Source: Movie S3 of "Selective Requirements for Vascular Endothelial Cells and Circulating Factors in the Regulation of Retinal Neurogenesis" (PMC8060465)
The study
The authors use zebrafish embryos in which vascular endothelial cells, blood flow or red blood cells are disrupted, and examine how the neural retina develops.

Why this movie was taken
It is one of three movies used to check the endothelial cell ablation method. The embryo is doubly transgenic (cdh5:gal4; UAS:nfsB-mCherry), so vascular endothelial cells should make nitroreductase fused to mCherry. Metronidazole (10 mM, from 12 h post-fertilization) is converted by this enzyme into a cell-killing product. The live embryo is immobilised with tricaine in agarose, one eye facing the objective. Imaging is transmitted light (DIC), greyscale, with no fluorescent marker shown; a single focal plane, 40x lens, 40 ms exposures, filmed continuously for 1 min according to the methods, at 48 h post-fertilization. Frame interval not stated; no clock or scale bar in the frames shown. The companion movies show control embryos.

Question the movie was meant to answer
Is there any moving circulating material in the vessels of the eye in this treated embryo?

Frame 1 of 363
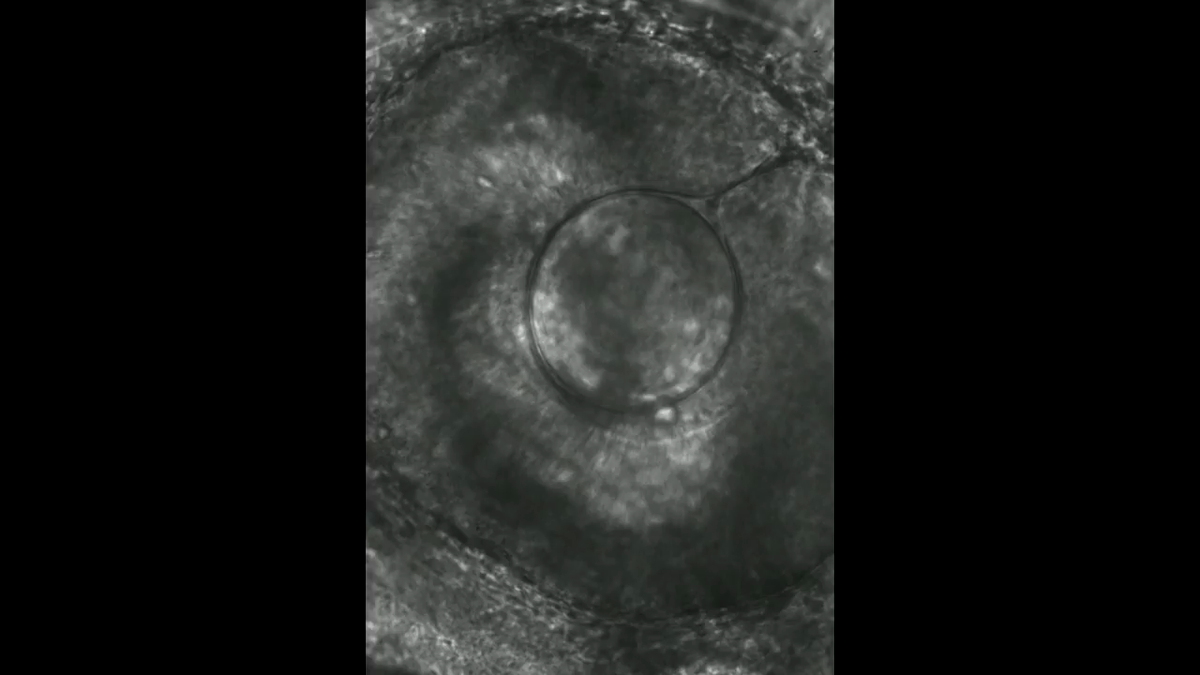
This is a living zebrafish eye at 48 h. The lens sits within the cup of the neural retina, and a thin granular rim, probably retinal pigment epithelium, bounds the cup. Light passes through the whole retina, so that epithelium is probably still weakly pigmented or its pigment was suppressed for imaging. The thin seam running from lens to rim is most likely the choroid fissure, which would make that side ventral; its margins still look distinct here. At this age the hyaloid artery normally enters through the fissure and branches behind the lens, and a hyaloid vein around the lens collects the blood, leaves through the fissure and joins the vessels of the eye surface [PMC4406013]. The connection of this vein to the surface vessels through a ring at the lens edge is only just forming at two days [PMC5405983].

The treatment is meant to remove the vessel lining: cdh5-driven nitroreductase should turn metronidazole into a toxic product inside endothelial cells, leaving no conduit for blood. The movie tests that functionally, because moving cells would reveal surviving, perfused vessels.

The retina and lens remain organised, so the eye has formed despite treatment. The retina hugs the lens, except at a small angular gap where the fissure meets it, and I cannot identify a blood-filled vessel there or along the lens margin. The bright body at the lens edge away from the fissure could be a rounded or dying cell; its identity is uncertain. One frame cannot show flow, and a single focal plane could miss deeper hyaloid vessels.

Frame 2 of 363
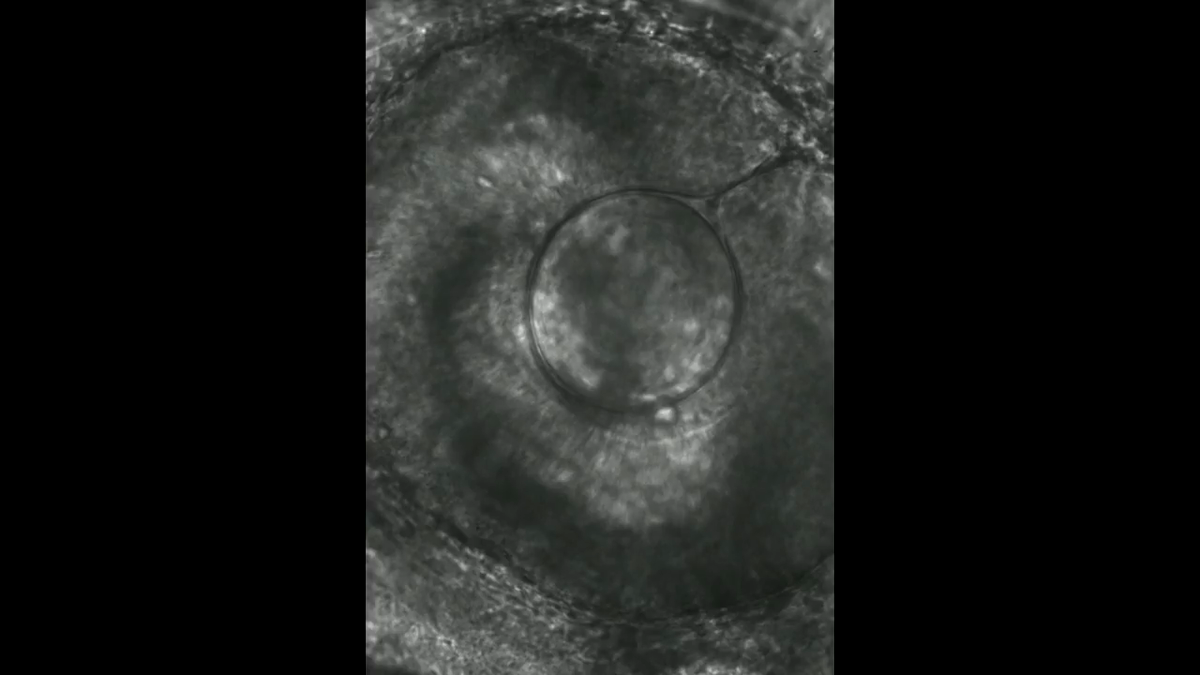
The eye shows no circulation over this single step: no cell travels through the fissure, around the lens margin or along the outer rim, and the retinal and lens textures keep their positions. The faint tonal shifts in the retina beside the lens are no larger than recording noise, so they do not indicate passing cells. The bright rounded body at the lens edge also stays put, which argues against a freely carried blood cell, although a lodged or dying cell remains possible.

The file repeats most camera exposures, so only about 122 distinct moments fill it; if they span the full minute, this step is about half a second, roughly one heartbeat. In the metronidazole-treated companion embryo without nitroreductase, red cells change position over the same step. The stillness here therefore already differs from normal flow and fits a lost vessel lining, but it cannot yet exclude a momentary pause, a weak heartbeat or flow outside the focal plane.

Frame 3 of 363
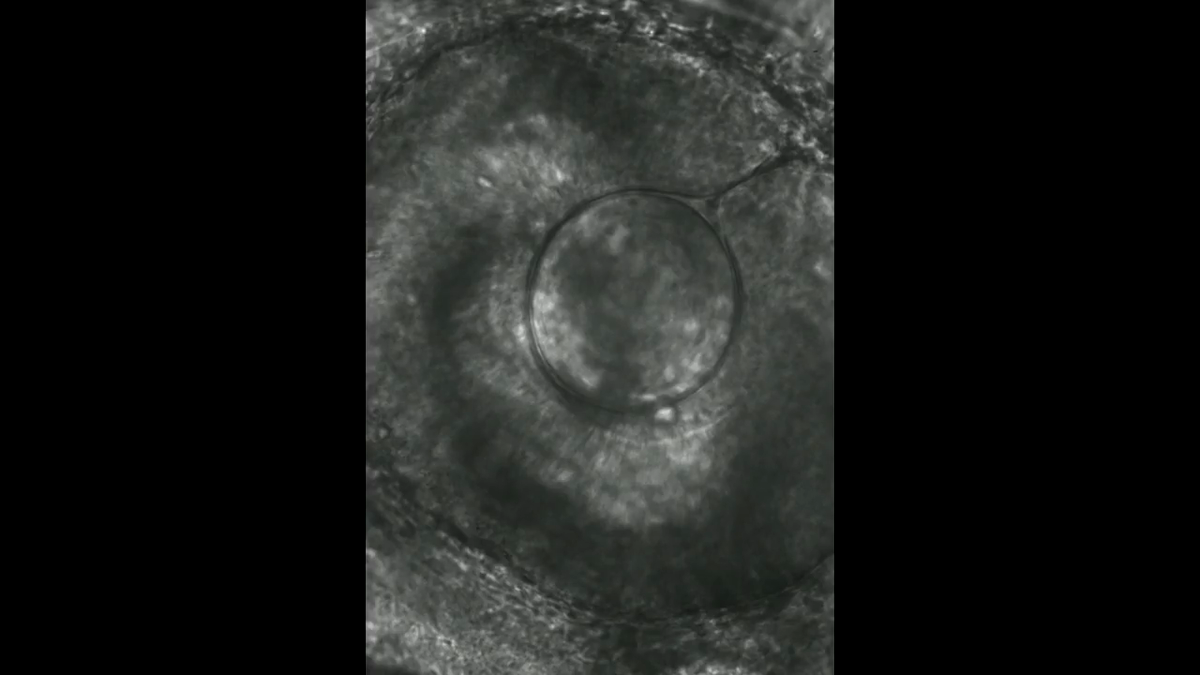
The eye again shows no circulation: no cell moves through the choroid fissure, along the lens margin or through the retina beside it, and the bright rounded body stays at the lens edge. The slight changes in retinal texture are no larger than recording noise, so they are not evidence of blood cells passing.

These are the first three separate exposures, about a second of life if the distinct exposures span the full minute. In other work the heart beats a little over twice a second just after two days, with little change under tricaine [PMC13498993], so about two beats should have passed. Neither tissue displacement from a pulse nor a red cell is visible in this plane. That fits ablated endothelium leaving no perfused channel, but an intact vessel outside the plane, or one stalled by a weak heart, would look the same. Stillness through many beats would rule out a brief pause between beats, though not those two alternatives.

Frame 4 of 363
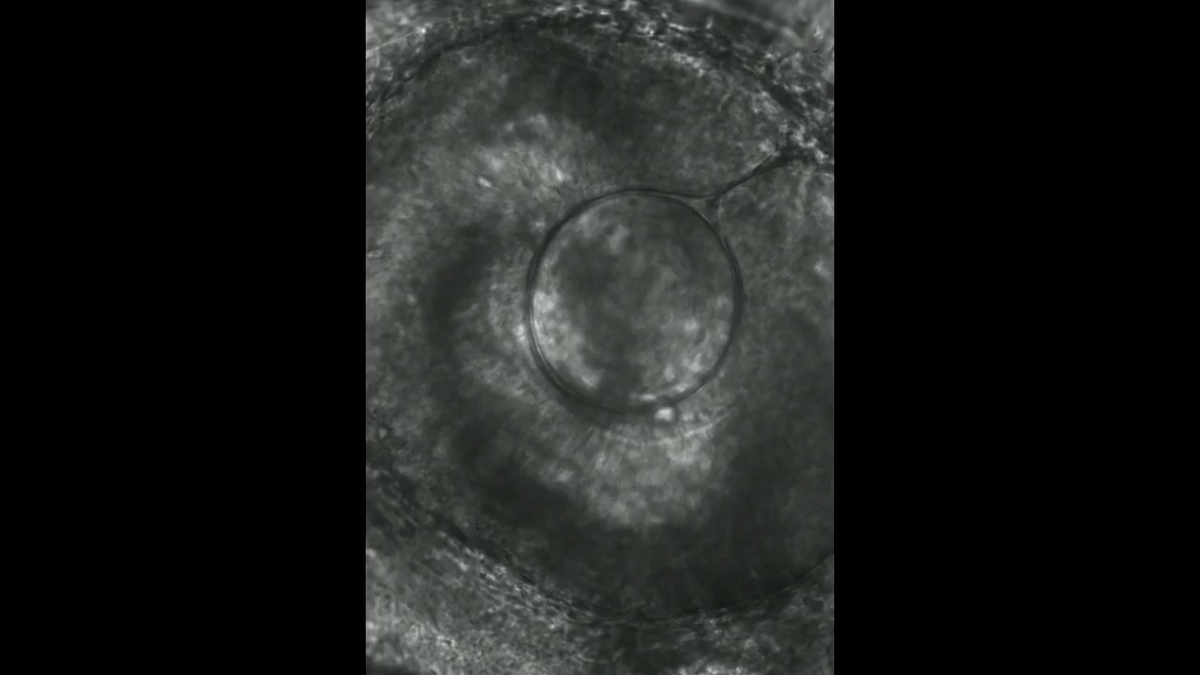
The eye's state is no better known than a moment ago, because this frame repeats the preceding camera exposure; the same repetition holds moving red cells still in the control embryos. The retinal cells beside the lens, the fissure seam, the small rounded cell-like body in the outer retina and the bright one at the lens edge hold their positions, but that adds no new test of flow.

The evidence so far rests on three exposures over about a second, if the distinct exposures span the minute. A perfused hyaloid loop in this plane should have shifted its red cells between them, as it does in the drug-treated control, so a pause between beats is a weaker explanation than at the start. The stillness remains consistent with loss of the endothelial lining, but it cannot show that those cells are gone, since a stalled heart or vessels lying deeper would look the same.

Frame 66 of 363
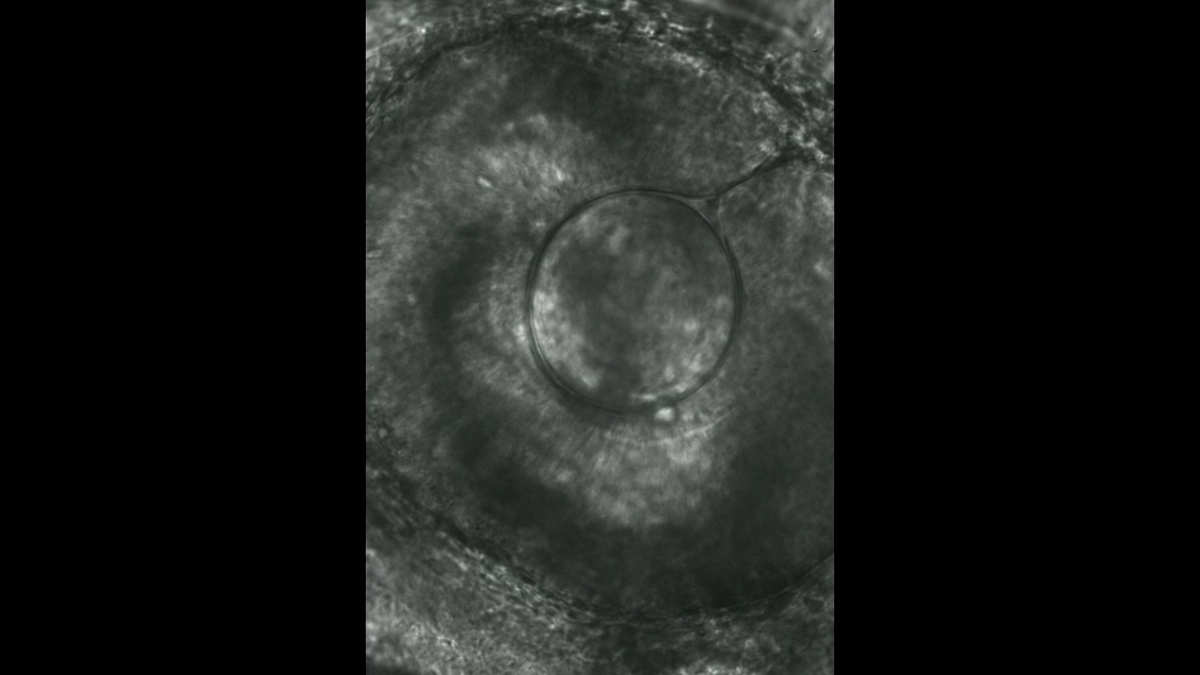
The eye is in the same state after what would be about 10 s if the frames span the full minute, long enough for some twenty or more normal heartbeats. In a perfused vessel, red cells would have been replaced many times over, so their arrangement should differ between two such separated moments. Instead, the fissure seam, the gap where it meets the lens and the lens margin look the same, and no travelling cell is visible. The finer retinal grain is a change in recording sharpness, not in the cells.

The bright body at the lens edge has also kept its place and shape, so it is probably a resident, lodged or dying cell, not one in transit. A brief pause between beats is now an unlikely explanation. Loss of the endothelial conduit remains a good fit, but a stopped or very weak heart, or flow outside this plane, would leave the same picture.

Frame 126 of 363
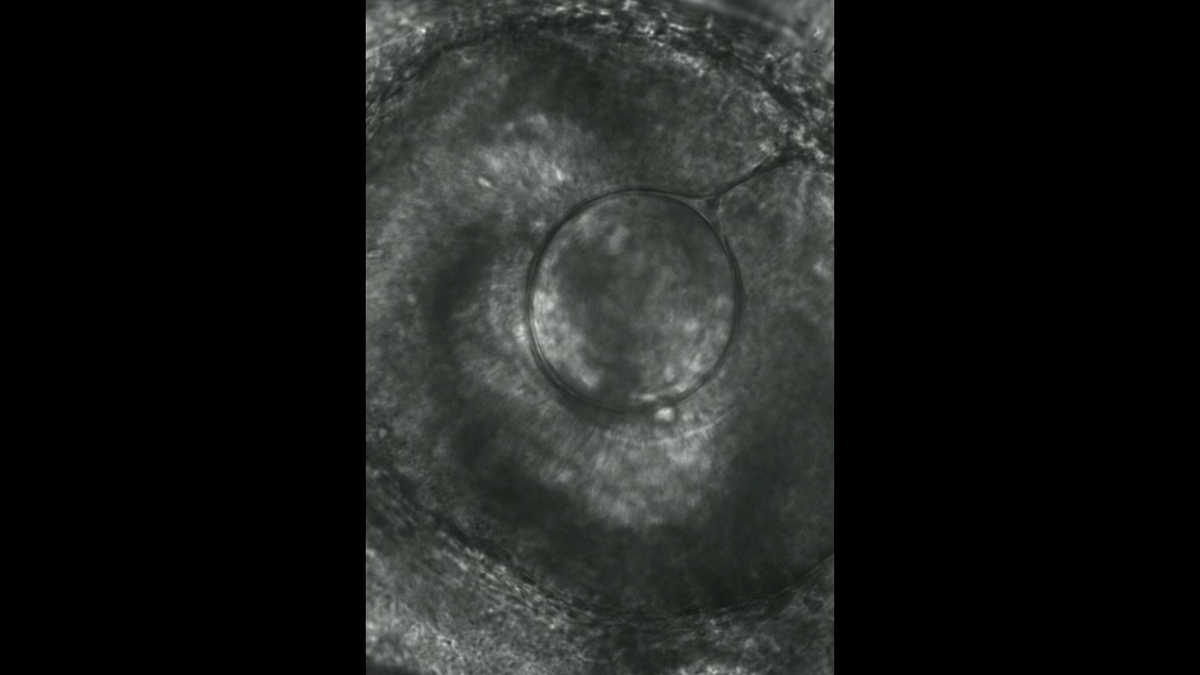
The eye still shows no circulation at what would be about 20 s, if the frames span the full minute. Through the whole interval since about 10 s, no cell appears at any exposure in the fissure, in the gap where it meets the lens, or along the lens margin. Intermittent flow in this plane is therefore unlikely, because the drug-treated control shows cells in its fissure at nearly every exposure. The bright body remains fixed at the lens edge, so it still gives no sign of transport.

Neither lens nor retina shows a detectable pulse, but retina away from vessels barely moves in the controls either, so this says little about whether the heart is beating.

The retinal cells keep their radial texture beside the lens, with no new rounding or disruption visible. In other work, zebrafish embryos survive several days without circulation [PMC7554775], probably because oxygen diffuses in through the skin, which may help this retina persist. The lack of flow fits endothelial loss, but a failing heart or vessels outside this plane remain possible.

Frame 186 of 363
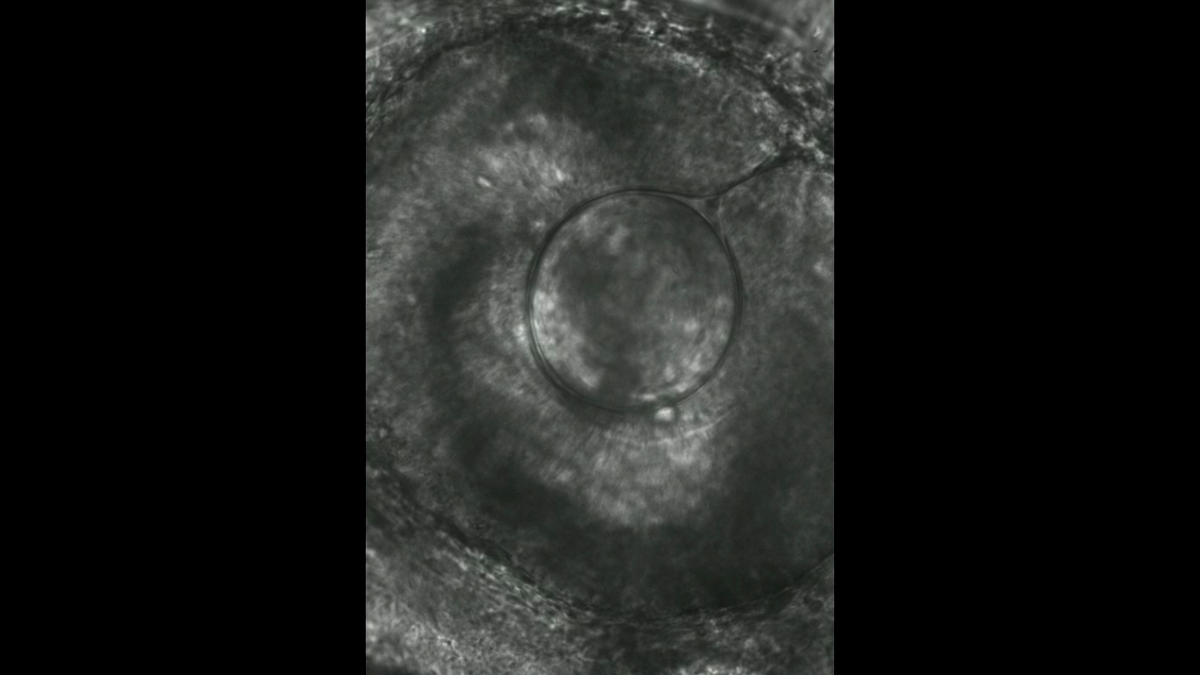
The eye shows no circulation at what would be about half a minute, if the frames span the full recording. At none of the exposures since about 20 s does a cell appear along the fissure, in the gap where it meets the lens, or around the lens margin. The lens and retina show no pulse, and their texture matches that of about 10 s earlier. The bright body at the lens edge is still fixed, which further weakens the idea of a cell in transit.

The continued stillness also argues against slow, creeping flow in this plane: in the drug-treated control, cells creep along part of the lens margin over many exposures, and no such tracks appear here. If intact vessels had merely stalled, one might expect stationary blood cells held in a channel; I can identify no such column beside the lens or in the fissure. The retina also hugs the lens here, whereas both controls have a crescent-shaped space between lens and retina. That mildly favours a lost or collapsed conduit, as endothelial ablation would produce, but an empty vessel, one outside the plane, or a different tilt of the eye could look the same.

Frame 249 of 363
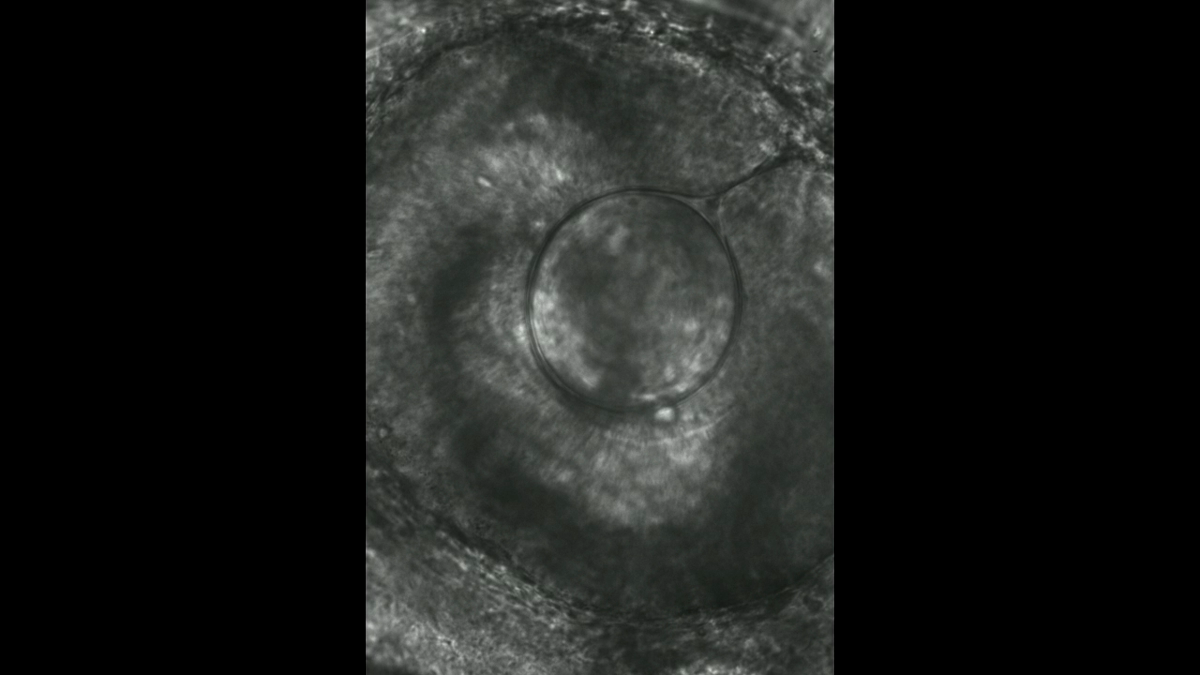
The eye still shows no circulation at what would be about 41 s, if the frames span the full minute. At none of the exposures since about half a minute does a cell appear in the fissure, in the gap where it meets the lens, or along the lens margin, and the bright body remains in place.

The mottled pattern seen through the lens is also unchanged. Hyaloid vessels normally lie directly behind the lens, and in the drug-treated control their red cells can be seen moving through it, out of focus, in a dimmer image than this one. Their absence here weakens the idea that flow is simply hidden below this plane, though sparse or faint cells could still escape notice.

Earlier notes treated heart failure as an alternative to endothelial loss, but the two could occur together: in zebrafish, VE-cadherin, the product of cdh5, is needed for endocardial junctions and heart function [PMC2808391], so metronidazole could damage the heart's lining as well as the vessels. The heart is not in view, so this remains a guess.

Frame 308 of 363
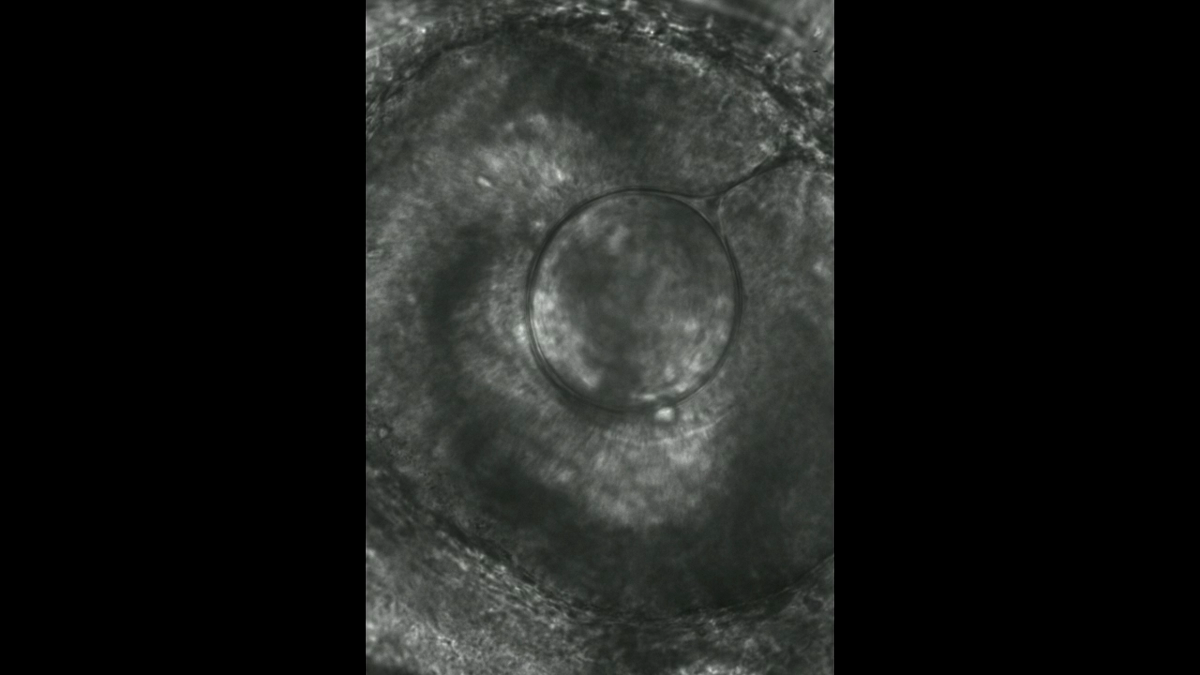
The eye still carries no visible circulation at what would be about 51 s, if the frames span the full minute. At none of the exposures since about 41 s does a cell appear in the fissure, along the lens margin or across the mottled pattern seen through the lens. The bright body has not moved, and the retinal cells beside the lens keep their radial order, with no new sign of damage.

The test detects moving cells, not fluid, so vessels carrying only plasma would look equally still. In zebrafish, primitive red cells are thought to arise from precursors shared with endothelium [PMC8790037], so early ablation might also reduce their number or keep them from entering circulation. The absence of any tissue pulse gives only weak evidence against such cell-free flow, since retina away from vessels hardly moves in the controls. The functional result is therefore consistent with endothelial loss, but showing that the cells themselves are gone would need the mCherry signal or another endothelial marker.

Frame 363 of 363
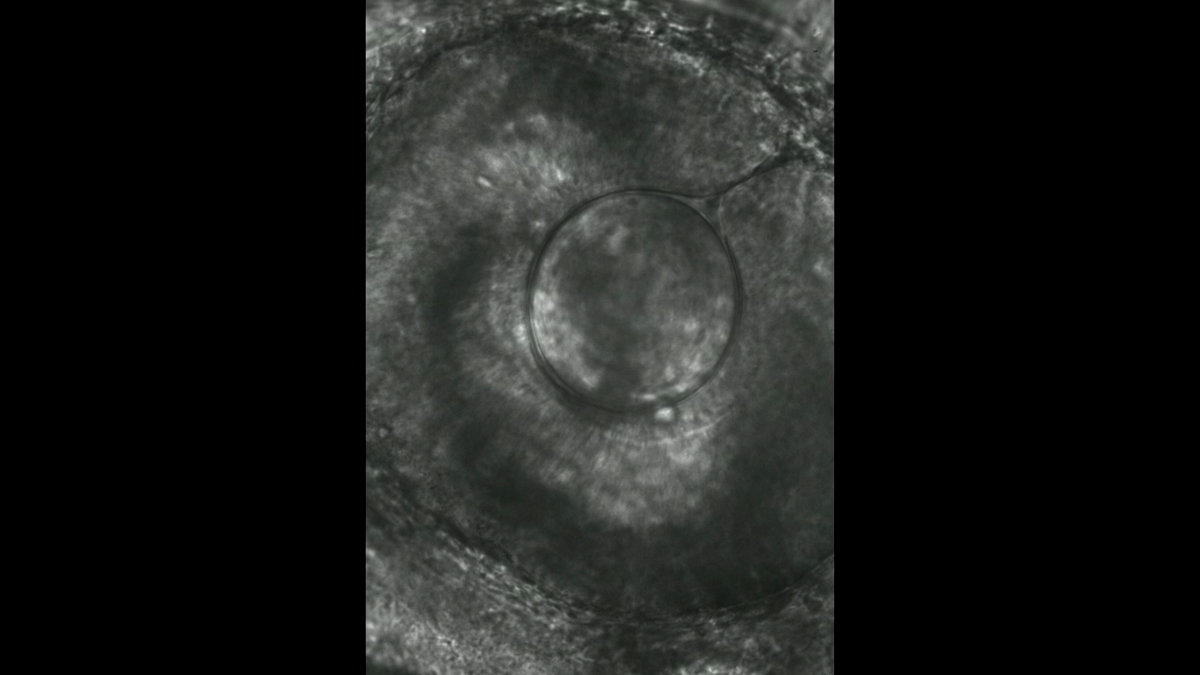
The eye ends the recording, at about one minute if the frames span it all, as it began: without visible circulation. No cell appears in the fissure, around the lens margin or across the mottled pattern seen through the lens at any exposure since about 51 s, and the bright body remains in place. For this plane, the eye's answer to the movie's question is no.

The tissue just outside the eye is equally still, whereas blood also moves there in the drug-treated control. The loss is therefore probably not confined to the hyaloid loop, as expected if cdh5-driven killing reaches endothelium throughout the head, or if the heart no longer pumps.

Both companion embryos show vigorous flow in the fissure, around the lens and over the eye: one carries both transgenes without metronidazole, the other received metronidazole without nitroreductase. Neither the drug, the transgenes nor the mounting with tricaine is thus enough by itself to stop flow. What stops it is most likely nitroreductase and drug together, although a failed heart or absence of red cells could be the route.

If ablation worked, this retina has probably lost two things at once: blood delivery and any signals the endothelial cells provide. Its orderly appearance over one minute cannot reveal slower effects on growth or differentiation, so separating those influences needs embryos that keep endothelium but lack flow or red cells.

